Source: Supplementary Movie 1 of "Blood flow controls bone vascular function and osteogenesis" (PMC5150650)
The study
The authors examine how arteries, capillaries and veins are arranged in mouse long bones, image blood flow and vessel growth in living anaesthetised animals, and test how flow relates to vessel growth and bone formation.

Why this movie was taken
It is part of the basic description of flow in bone vessels. It shows the metaphysis of a living 10-day-old Flk1-GFP mouse; a companion movie covers the diaphysis. Green is GFP in endothelial cells, marking the vessels; red is dextran (2,000 kDa) injected into the bloodstream. No drug or surgery to alter flow is mentioned for this movie. Single panel, laser scanning confocal microscope. The printed clock runs from about 7 s to 29 s over 29 frames, about 0.8 s apart; the caption instead gives the length as 22 min, so the unit is in doubt, although the clock reads as seconds. Scale bar 20 µm.

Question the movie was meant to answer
How does blood move through the vessels of the metaphysis, and does the movement differ between vessels or along them?

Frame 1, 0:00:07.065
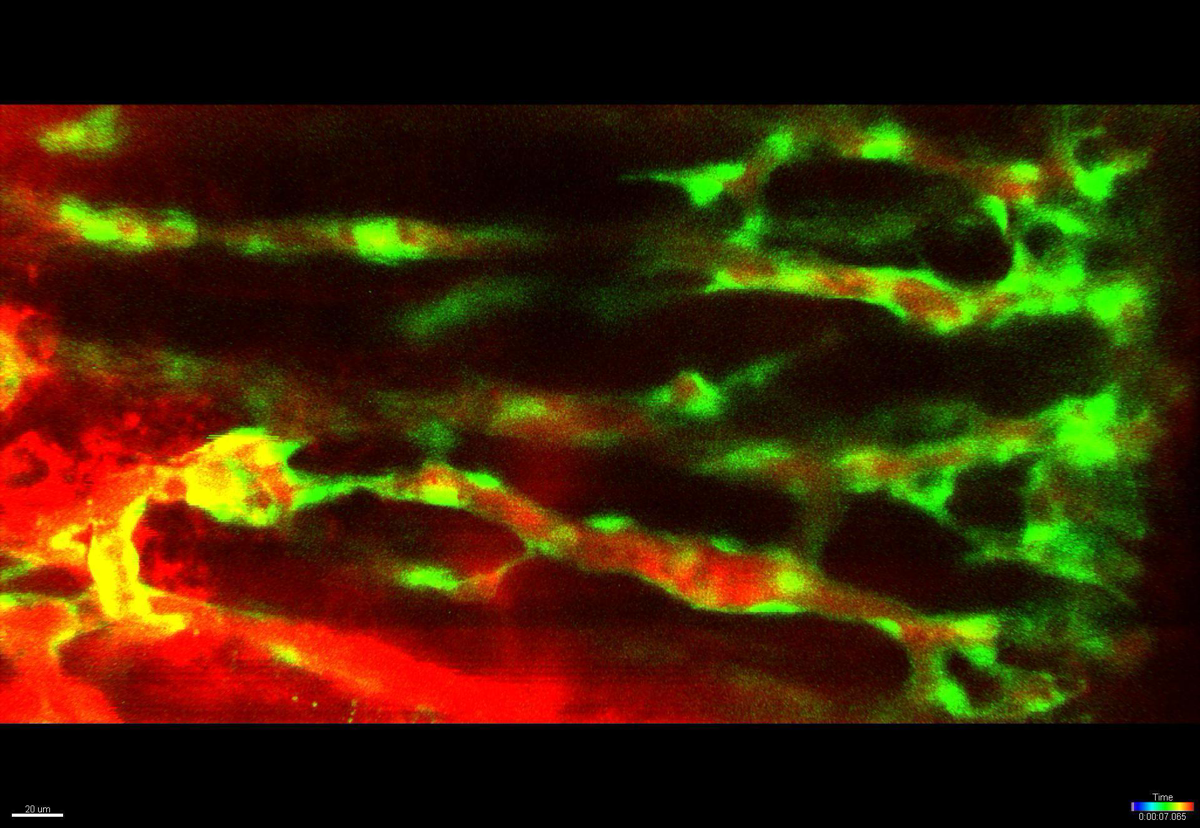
The metaphysis is the bone-forming zone beside the growth plate. At 10 days its capillaries are known from other work to run as parallel columns toward the cartilage and to join through loops and blunt buds at the growth front. Arterial blood enters this network and drains toward the marrow sinusoids. Flk1-GFP marks endothelial cells expressing the VEGF receptor VEGFR2. The 2,000 kDa dextran is too large to cross intact endothelium readily, so it labels plasma; red cells exclude it and should pass as dark shadows. Following these shadows can show direction, speed and any differences between branches.

Here the columns converge on a GFP-rich front of bulges and short cross-links, beyond which vessels stop, so the growth plate probably lies there. The dark spaces between columns probably hold mineralising cartilage, bone and osteogenic cells. Dextran already fills most columns, so they are open to the circulation, and patchy dextran within the wider lumens fits packed red cells. Dextran is weaker near the front, through narrower lumens, less plasma or focal depth. It is intense at the opposite end, where diffuse signal outside clear walls could be leakage or out-of-focus vessels. One frame cannot establish flow or its direction.

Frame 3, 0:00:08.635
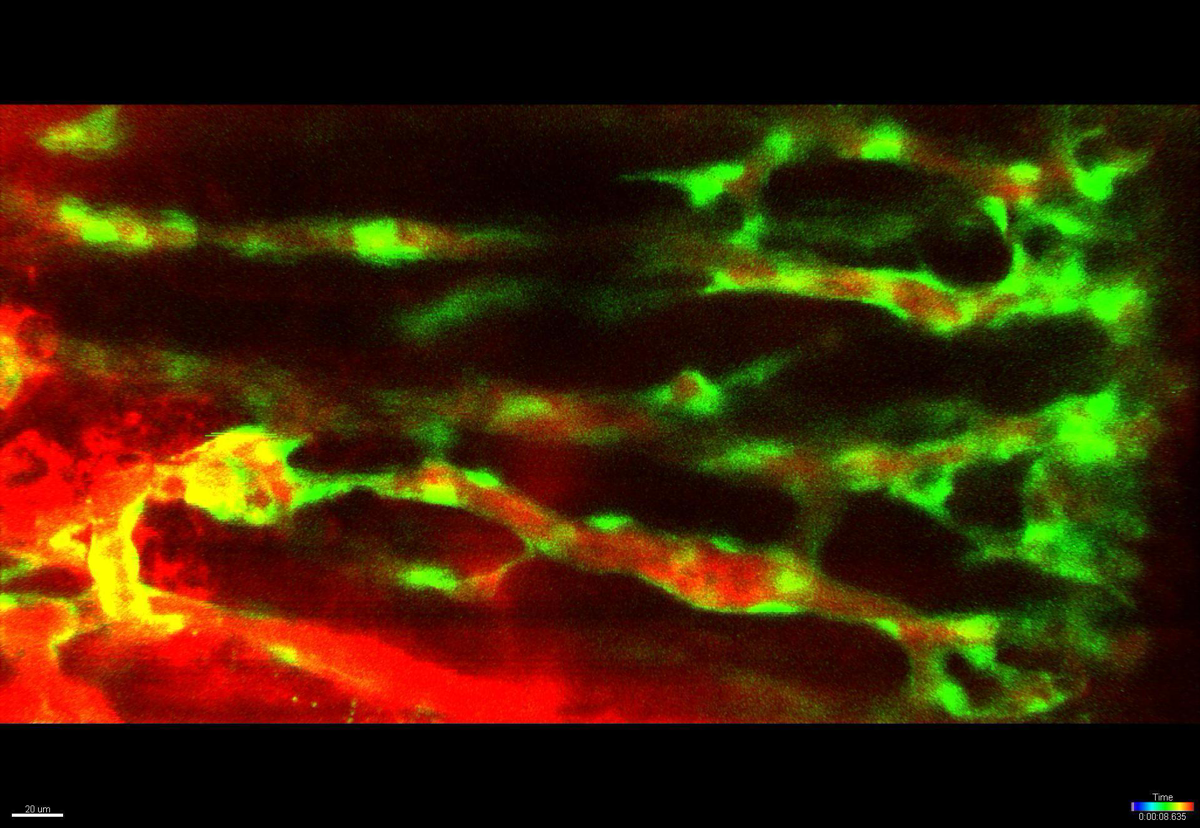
Blood is moving through the widest column toward the growth front, slowly enough for single shadows to be followed. In its swollen part two dark shadows, where cells displace dextran-labelled plasma, each advance about 7 µm per 0.8 s, roughly 9 µm/s if the clock reads seconds. They are about 7 µm across, as expected for a red cell or two together, and they keep their spacing, which noise would not do. The GFP-marked walls beside them move far less, so this is blood and not tissue drift. Plasma already fills the lumen, so the dye is not washing in.

In the upper column near the front, the fixed outline of the oval patches comes from overlying GFP-marked endothelial cells, but the dextran itself is rearranged in every frame. No shadow there can be matched from one frame to the next. Blood probably passes faster than this interval can follow, so its direction is unknown. Bud and loop shape does not change, as expected when endothelial remodelling takes far longer than 1.6 s.

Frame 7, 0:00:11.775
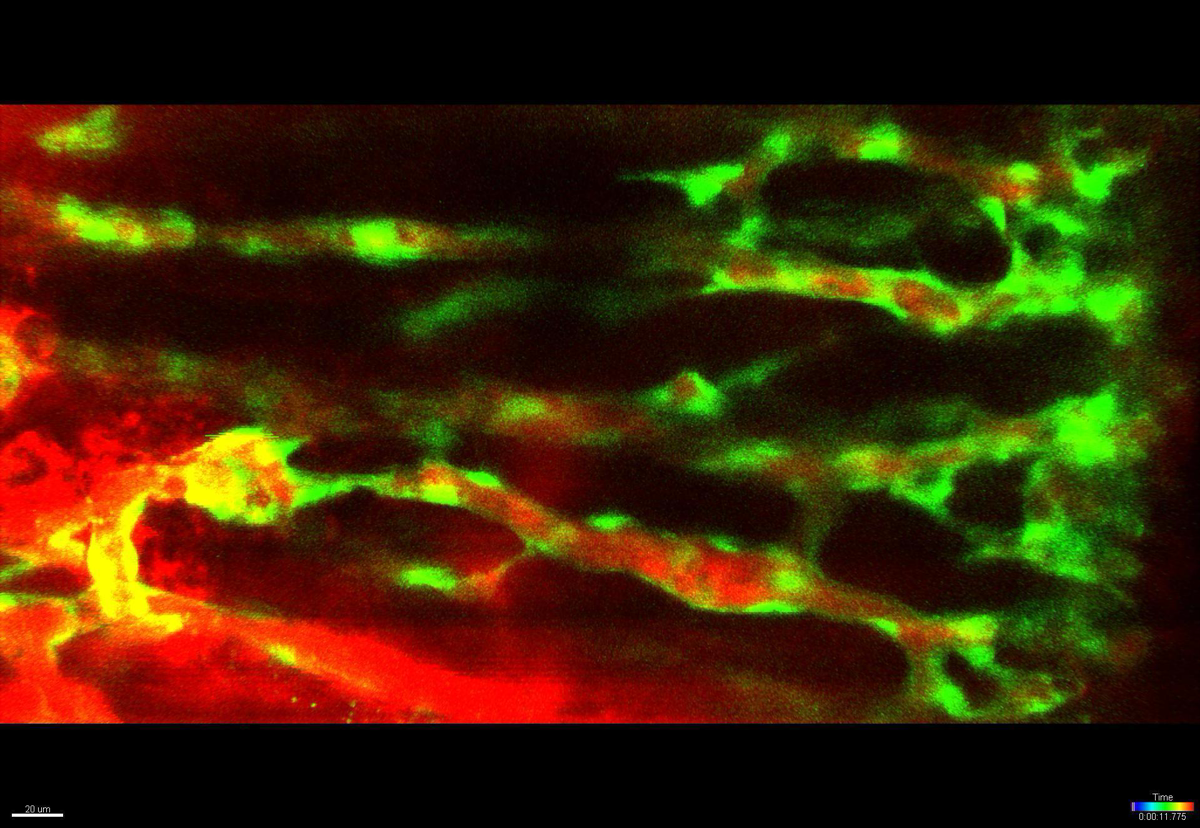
A denser train of blood cells now passes along the widest column toward the growth front. Several dark shadows in the dextran follow one another, and their uneven spacing is preserved as they go, so the order of cells can be read from frame to frame. They slow as the lumen widens: one moves about 12 µm in its first 0.8 s and only about 5 µm in the last, or from roughly 15 to 7 µm/s. Slowing is expected where the same blood spreads over a larger cross-section. The leading shadow reaches the end of the swollen part and drifts toward the side where the cross-branch joins, then can no longer be separated from its followers.

The upper column's dextran is again redistributed in each frame, within walls that hold their shape, so its contents are replaced within 0.8 s. The cross-branch keeps its faint dextran without a clear shadow. Dextran at the marrow side does not spread, so no fast leak is visible.

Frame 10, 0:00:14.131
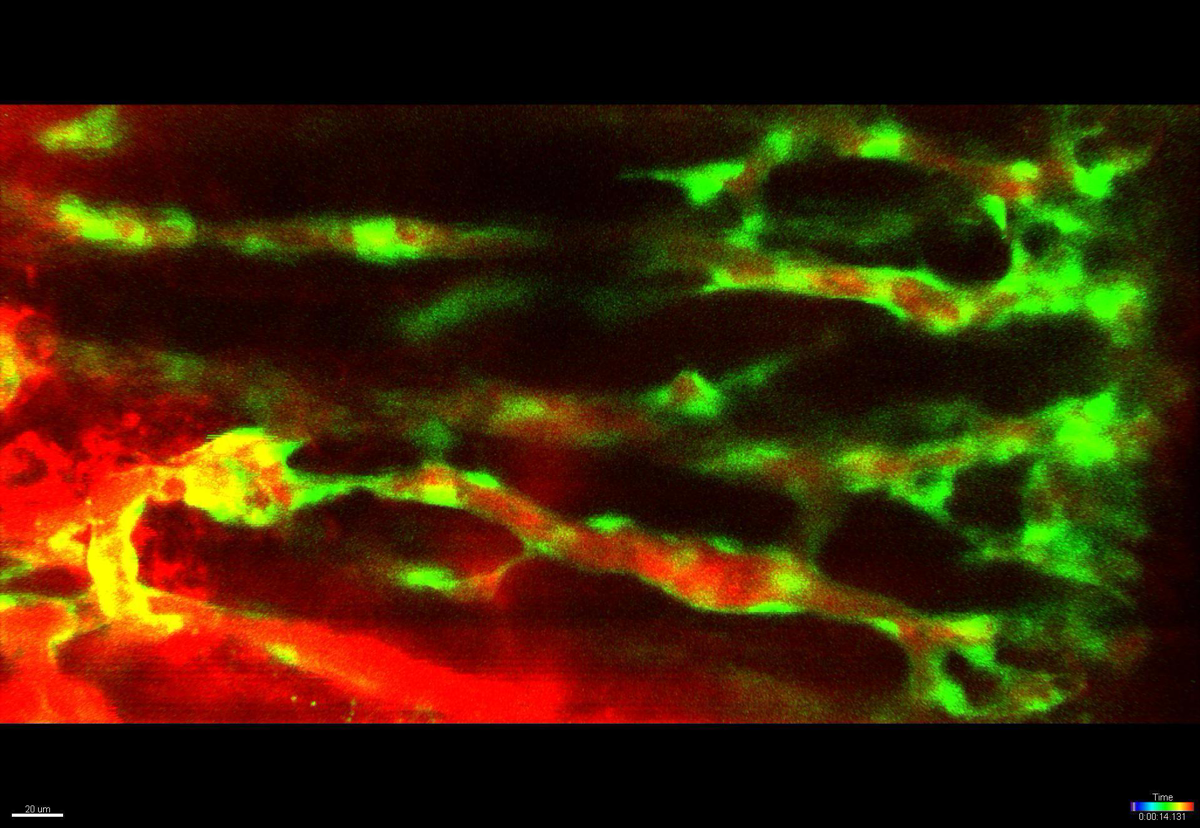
Blood cells keep arriving in the widest column and crowd at the end of its swollen part, before the lumen narrows. The train of shadows seen over the last seconds closes up there while still creeping toward the front, so outflow at this point is slower than the arrival. Some shadows then appear in the narrow continuation and move a further 13 µm or so toward the front in 0.8 s, so part of the blood does pass beyond the junction with the cross-branch.

At the marrow end of the same column, a shadow crosses the thin GFP-rich segment in steps of about 33 µm per frame. If it is one cell, it travels at roughly 40 µm/s, several times faster than cells in the swollen part. The thin segment is therefore probably an open, perfused inlet.

The upper column's contents change completely between frames, again without a trackable direction. No wall pulses visibly, but a mouse heart beats several times per second, so this interval would undersample a pulse.

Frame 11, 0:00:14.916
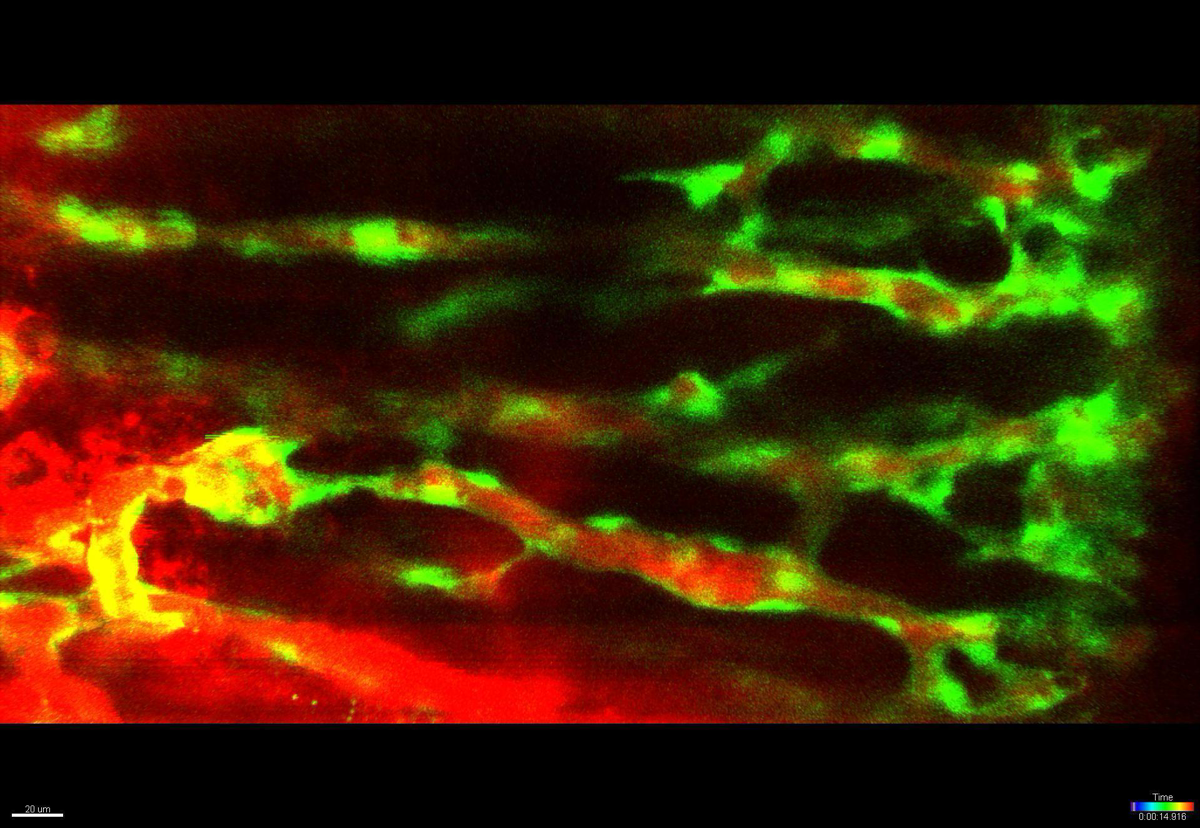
A plasma-rich stretch follows the train of cells through the widest column. The swollen part looks brighter and more even because few shadows lie behind the crowded group, which has moved on about 7 µm toward the front. The walls near the growth front shift by nearly a micrometre as the tissue moves, but that cannot clear shadows from inside the lumen. The proportion of cells to plasma therefore varies along this stream, as is known for narrow vessels elsewhere.

Behind the gap, the shadow that crossed the thin marrow-side segment has entered the wider lumen, about 25 µm further on, and is slowing. Two shadows in the narrow continuation, by contrast, have hardly moved, so blood there is almost paused while it still advances upstream. The upper column's dextran has been redistributed again, which shows that its contents turn over while the endothelium around them holds still. Flow thus differs between these vessels and along one of them.

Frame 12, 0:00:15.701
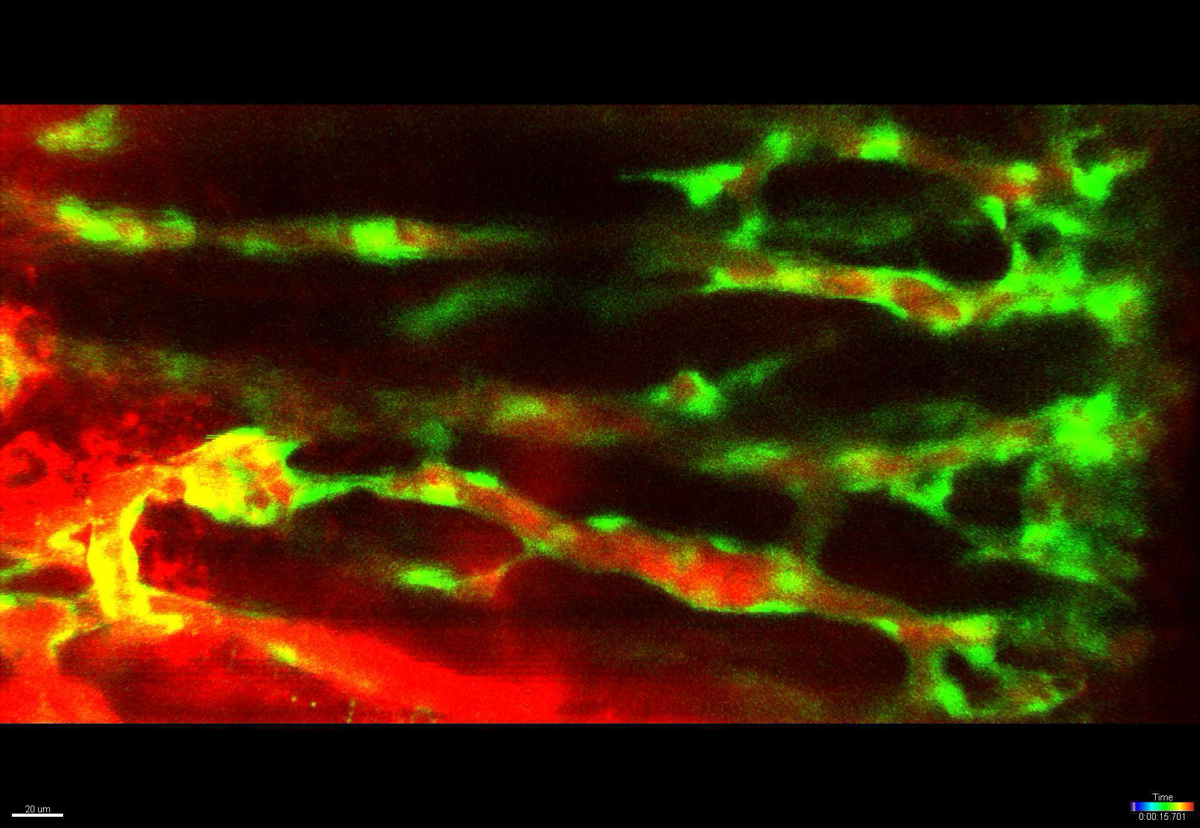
The plasma-rich gap moves on through the widest column as further cells enter behind it. The crowded group at the end of the swollen part advances another 6–7 µm toward the front, and a single shadow about 5 µm across follows at its upstream end, having moved about 10 µm in this interval. The mottling has thus returned because new cells arrived, and the brightening was the gap between them and not noise.

The shadow that came through the thin segment advances only about 13 µm this time, less than half its earlier step, in keeping with the wider lumen it has reached. In the narrow continuation the two shadows keep their 7–8 µm spacing and shift forward a little, so they are probably cells held in slow blood. The upper column again shows a new arrangement of shadows. The cross-branch keeps its faint dextran without a clear cell.

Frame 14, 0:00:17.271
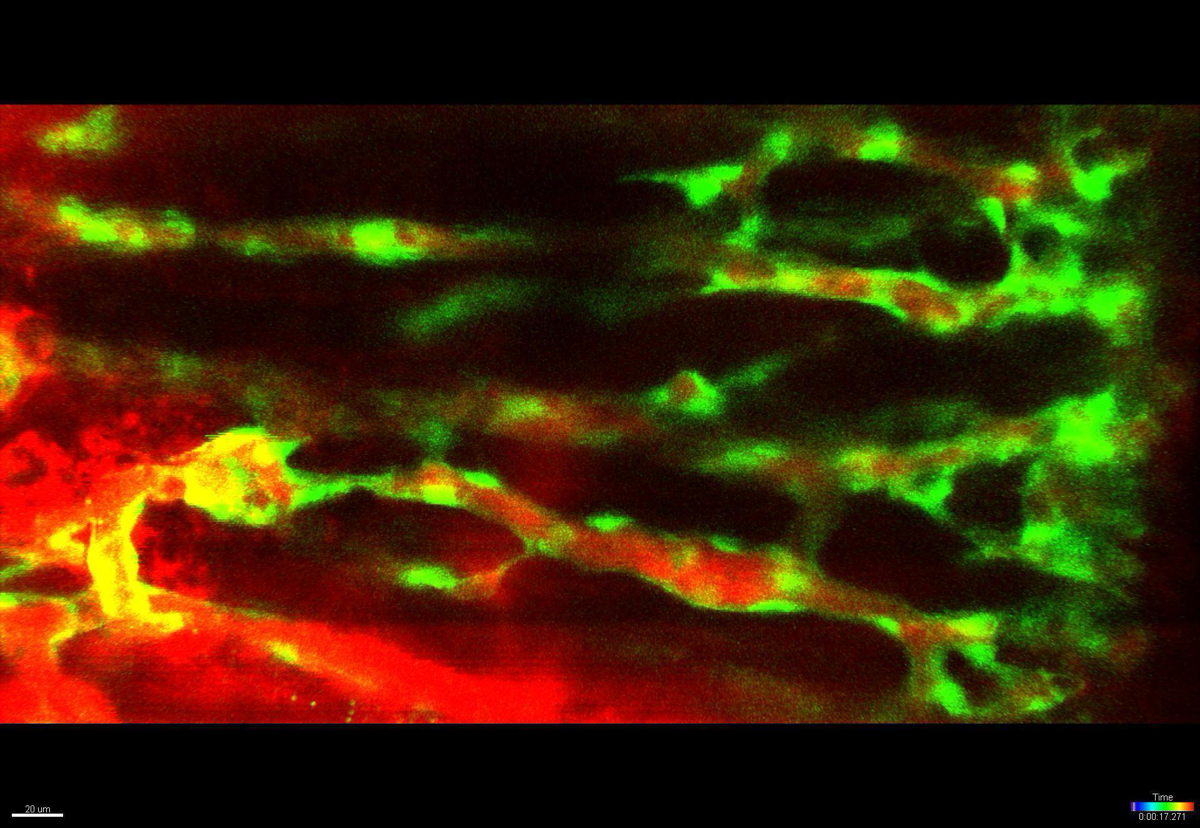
The last of the crowded cells reach the junction where the widest column narrows and the cross-branch joins. Over 1.6 s their group splits, with one shadow ending at the mouth of the cross-branch and another staying at the entrance of the narrow continuation. A faint dimming also appears within the cross-branch, so a cell may be in it, but its direction cannot be told. The cell that crossed the thin segment has now come into the swollen part, continuing toward the front.

The two shadows in the narrow continuation stay within about 2 µm of their places. Blood is therefore nearly standing still there while it advances upstream, which means that most of the arriving blood must leave at the junction, by the cross-branch or a vessel outside the focal plane.

At the marrow side, dextran-bright spots and dark gaps keep their places beside the strongly labelled vessel. They are probably outside the main stream, perhaps tracer trapped or taken up by perivascular cells, or slow sinusoidal blood.

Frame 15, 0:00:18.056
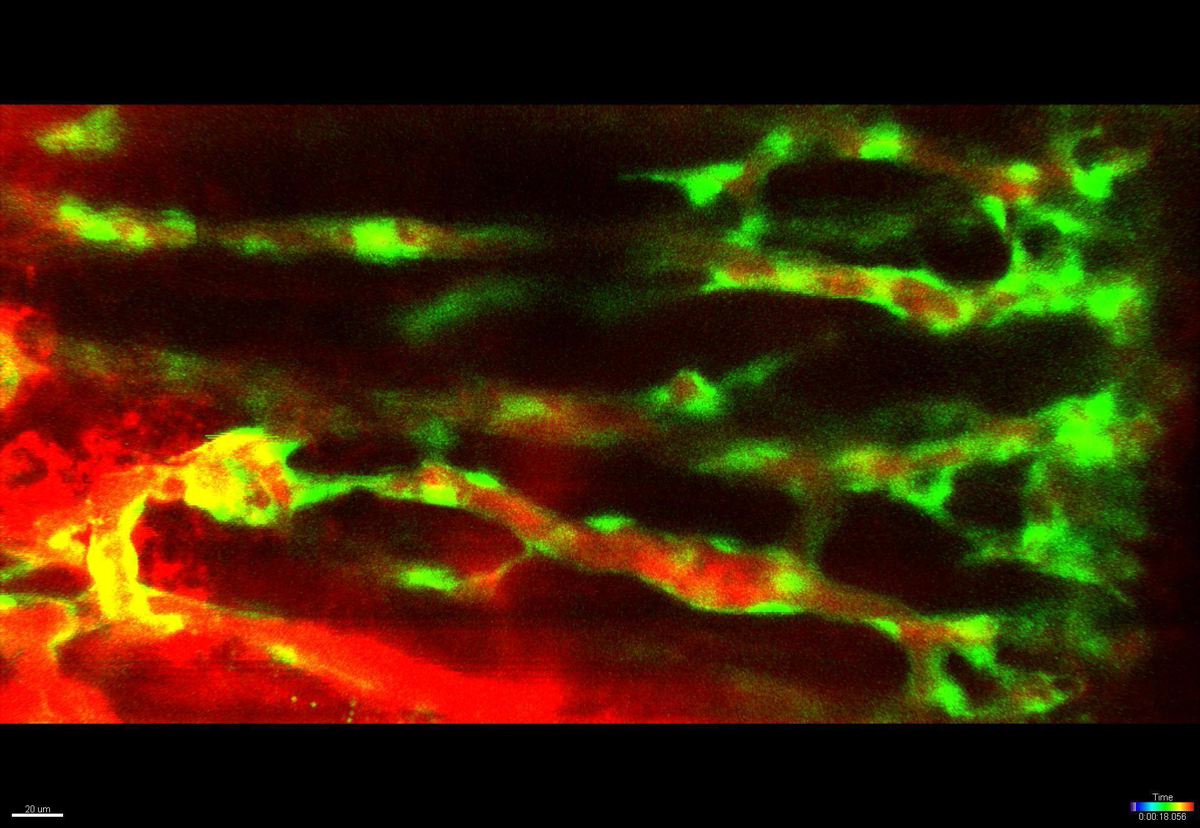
A single blood cell continues through the widest column toward the growth front. Its shadow, about 5 µm across and a quarter dimmer than the plasma around it, moves about 9 µm in 0.8 s, or some 11 µm/s, past endothelium that shifts much less. Its size and persistence from the last frame fit one red cell in slow blood.

Beyond the junction with the cross-branch, the two shadows in the narrow continuation have again barely moved. A steady stream upstream with stationary cells downstream supports the view that blood leaves the column at the junction. The faint cross-branch is a candidate outlet, but no cell can be followed along it.

In the upper column, the oval lumen keeps its GFP-marked frame while the shadows inside it and further back are arranged anew. This column is therefore perfused as well, and its contents change more from frame to frame than those of any other resolved vessel here.

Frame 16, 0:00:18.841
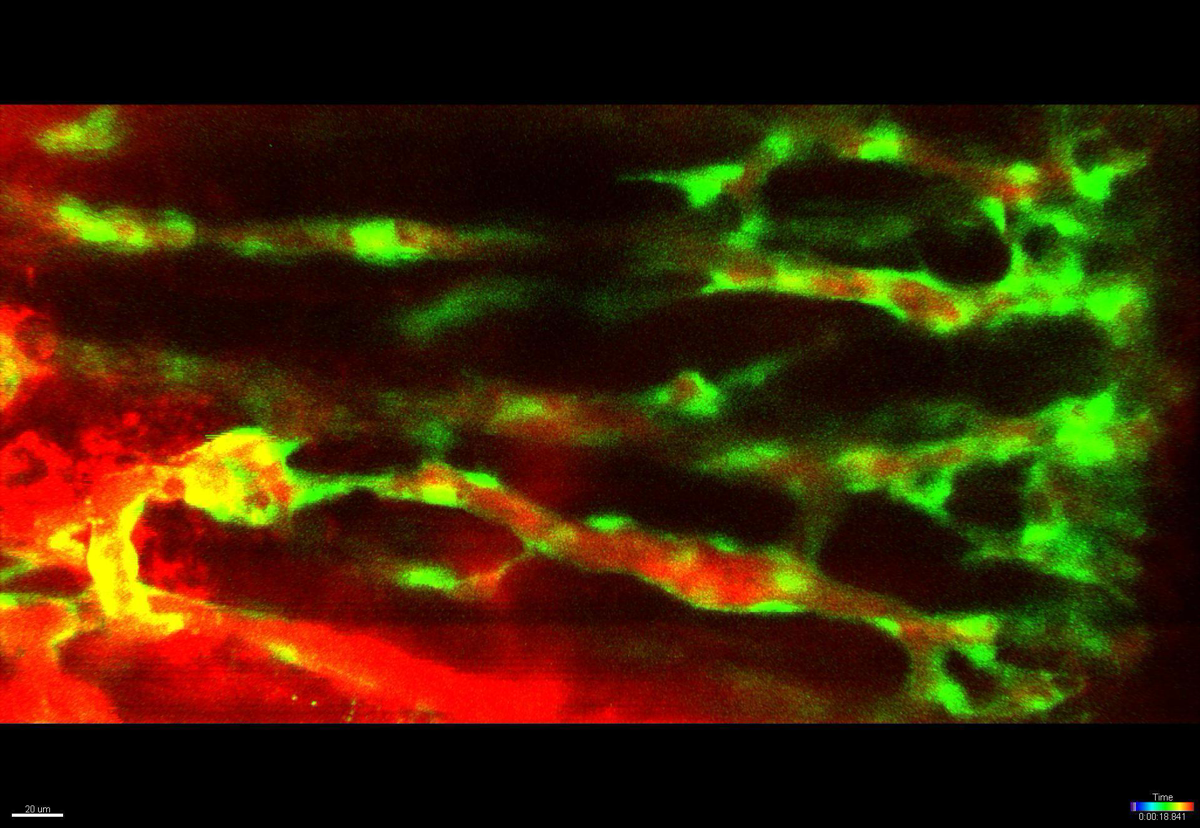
Blood cells keep moving toward the front in the widest column, where the shadow followed in the swollen part advances about another 10 µm. At the entrance of the narrow continuation a shadow now lies about 10 µm beyond the junction. It could have come forward from the swollen part or back from the pair beyond it, so its direction is unclear. One of that pair still holds its place.

Nearer the front, several new shadows of cell size appear in the limb of the fork that runs on toward the growth front. That limb therefore receives blood cells as well as plasma, although one interval cannot show which way they came. In the upper column's oval lumen the dextran becomes less even. This is real movement of blood contents, because the change exceeds noise several times over and the GFP-marked wall does not share it.

